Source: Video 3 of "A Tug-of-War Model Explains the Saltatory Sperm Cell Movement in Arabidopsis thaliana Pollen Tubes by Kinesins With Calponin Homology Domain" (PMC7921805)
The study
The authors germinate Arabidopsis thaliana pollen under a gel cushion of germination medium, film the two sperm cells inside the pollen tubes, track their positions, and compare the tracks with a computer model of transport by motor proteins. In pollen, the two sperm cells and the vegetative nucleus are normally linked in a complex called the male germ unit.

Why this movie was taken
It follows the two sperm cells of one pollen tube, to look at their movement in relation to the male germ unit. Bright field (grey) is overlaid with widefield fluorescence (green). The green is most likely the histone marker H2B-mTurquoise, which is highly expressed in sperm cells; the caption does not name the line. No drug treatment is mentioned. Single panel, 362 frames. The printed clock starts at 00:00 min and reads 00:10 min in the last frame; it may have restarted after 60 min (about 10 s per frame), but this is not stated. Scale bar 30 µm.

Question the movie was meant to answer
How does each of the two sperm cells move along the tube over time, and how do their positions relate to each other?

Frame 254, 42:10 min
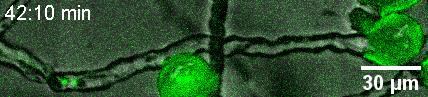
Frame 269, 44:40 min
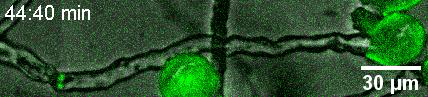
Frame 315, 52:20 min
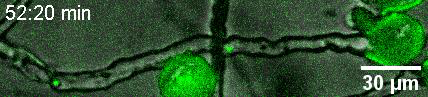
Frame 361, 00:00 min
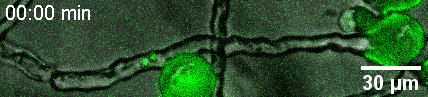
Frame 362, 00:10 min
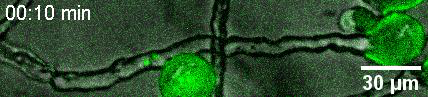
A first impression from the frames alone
The sperm approach each other from opposite ends in bursts that start and stop together. Seen: after a gap of about 110 µm, the two H2B bodies move toward each other in two shared episodes (about 57:20-58:10 and 59:10-59:40), with a shared pause between them. They stop about 5 µm apart. Opposite motion rules out one uniform flow. Inference: shared timing is not expected of two fully independent motor-driven cargos. It suggests either a very extensible tether shortening from both ends, or a pulsed circulation whose opposite lanes speed up together. My notes favoured independent transport because one sperm sat still at the widest gap, but the common timing was not explained. A slack tether that becomes taut, or two lanes under one tube-wide control, would fit both facts. With only two bursts, chance remains possible.

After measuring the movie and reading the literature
Two parted sperm cells meet again, untimed
In one pollen tube, two sperm cells about 100 µm apart moved towards each other and met within about 2.5 minutes, but their starts and stops matched only loosely, and joint moves were not clearly more common than chance.

What would settle the cause could not be done here: there is one event in one tube, sampled every 10 s, with no marker for actin or the sperm membrane. The one added test of my earlier favourite cause came out against it.

Pollen tubes carry two sperm cells that normally travel as a pair. Here they came apart and, near the end of the film, came together from opposite directions. That reunion is real: the gap closed from 99 to 5 µm between frames 344 and 359, each cell covering about 46-48 µm. Drift, focus and duplicate frames do not explain it.

The claim that the bursts start and stop together does not hold at this resolution. In both bursts the cell nearer the grain moves first and the other follows one frame later. The distal cell also stops once and reverses once while its partner keeps moving. Signed velocities are uncorrelated in both separated periods. Shared moving steps number 7 and 7 where about 4 are expected, not significant, and before the event only 1 of 16 moving steps was shared. Speed ranks are correlated in one period of two. The approach is uncommon against shifted tracks, p 0.07.

A tether pulling from both ends is unlikely, because the proximal cell left at up to 3 µm/s while its partner hardly moved. A slack link is not excluded. Two lanes under one clock find no consistent support in lateral position.

The tube was nearly clear of dark particles just before the reunion, and they returned from frame 344. This suggested that restarting traffic released both cells. Across the film, however, cover rose at only 5 of 11 long departures, no better than random frames (p 0.24; without this event 8 departures, p 0.33). The joint lull even fell at the highest cover. I therefore favour separate, intermittent carriage with largely chance overlap, about 60%, and keep restart at about 20%. Because the distal cell sat at what looks like the end of its tube section, its only long run was toward its partner. The carrier is untested. Sperm steps of 1-3 µm/s exceed the paper's 10 nm/s and also the 0.22 µm/s mean of lipid droplets in Arabidopsis tubes.

The paper reports independent movement after dissociation, which this supports, but not the reunion. Its Figure 2B seems to end in one; arrowheads match an earlier separation in reverse order, 1.6 px error, with 20 s labels for 70 s. Figures 1, 4 and 7 add nothing on separated cells. No other movie contains a separated pair.

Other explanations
1. Restart of tube traffic released both cells (about 20%; my earlier favourite, lowered). The added test came out against it as a rule: particle cover rose by >2 points at 5 of 11 long departures, mean change 1.17 against 0.44 for random frames, p 0.24; without this event, 8 departures, p 0.33. For: cover was 2.0-2.8% in frames 338-343 (lowest 2% of windows), 5.9% at 344, 20.5% at 353; both departures shared by the two cells (239; 343/344) came with rises of 2.8-3.6 points (2 cases, noticed afterwards). Cover followed summed speed in frames 198-247 (rho 0.42, beats all shifts) but not in 283-358 (rho 0.09, p 0.34). In 283-358 the proximal cell moved in 9/25, 8/25, 6/25 steps from low to high cover. The joint lull fell at the highest cover.
2. Two opposite lanes under one clock (about 10%). Against: side position does not consistently separate directions (3 of 4 sections no clear difference; one differs by ~2 px, few steps); one-frame lags.
3. Tether shortening from both ends (about 5%). Against: frames 283-287, proximal cell carried about 90 µm while the distal one hardly moves; distal reversal at 350. A slack tether is not excluded.
4. Other causes, such as pressure or vacuole shifts (about 4%): untested.
5. Drift, focus, splicing or tracking error (<1%): checks.

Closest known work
Nearest: PMC7921805 (opened; source). Same tube, reports independent movement after dissociation; favours kinesins. Left as new: only the single mutual approach and its timing measurements, in 1 tube.
PMC11211427 (opened, passages): streaming around the vegetative nucleus goes with its movement, and myosin inhibition or mutation slows both. Differs: vegetative nucleus, not two separated sperm cells. It also says microtubules and kinesins restrain drifting.
PMC8062503 (opened, passages): supports a sperm-specific motive force; cites heat-induced separation of the pair.
PMC10346980 (opened, passages): lipid droplets in Arabidopsis pollen tubes move by actomyosin at a mean of 0.22 µm/s, SLOWER than the sperm steps here, which counts against a simple match to pollen streaming speed.
PMC11828830 (opened, passages): structural connection of the sperm cells; no 100 µm tether.
PMC4591342 (not opened, abstract): organelle speeds of 0.6-3 µm/s in Nicotiana benthamiana.

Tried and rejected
Signed-velocity correlation: none in 2 of 2 periods. Shared moving steps: not significant in 2 of 2. Speed rank correlation: clear in 1 of 2. Mutual-approach window test: p 0.25 and 0.07. Lane position: no consistent separation. Particle flow by cross-correlation at 10 s: near baseline; the sperm control reads 0.56 µm/s, so uninformative. Traffic restart as a trigger: 5 of 11 long departures, p 0.24; 8 without this event, p 0.33. Moving fraction by particle cover: rises for the distal cell in frames 198-247 (7/17, 10/16, 11/16), falls for the proximal cell in 283-358 (9, 8, 6 of 25). Drift, focus, duplicates: clean. Seven literature searches of open papers found no reunion report.

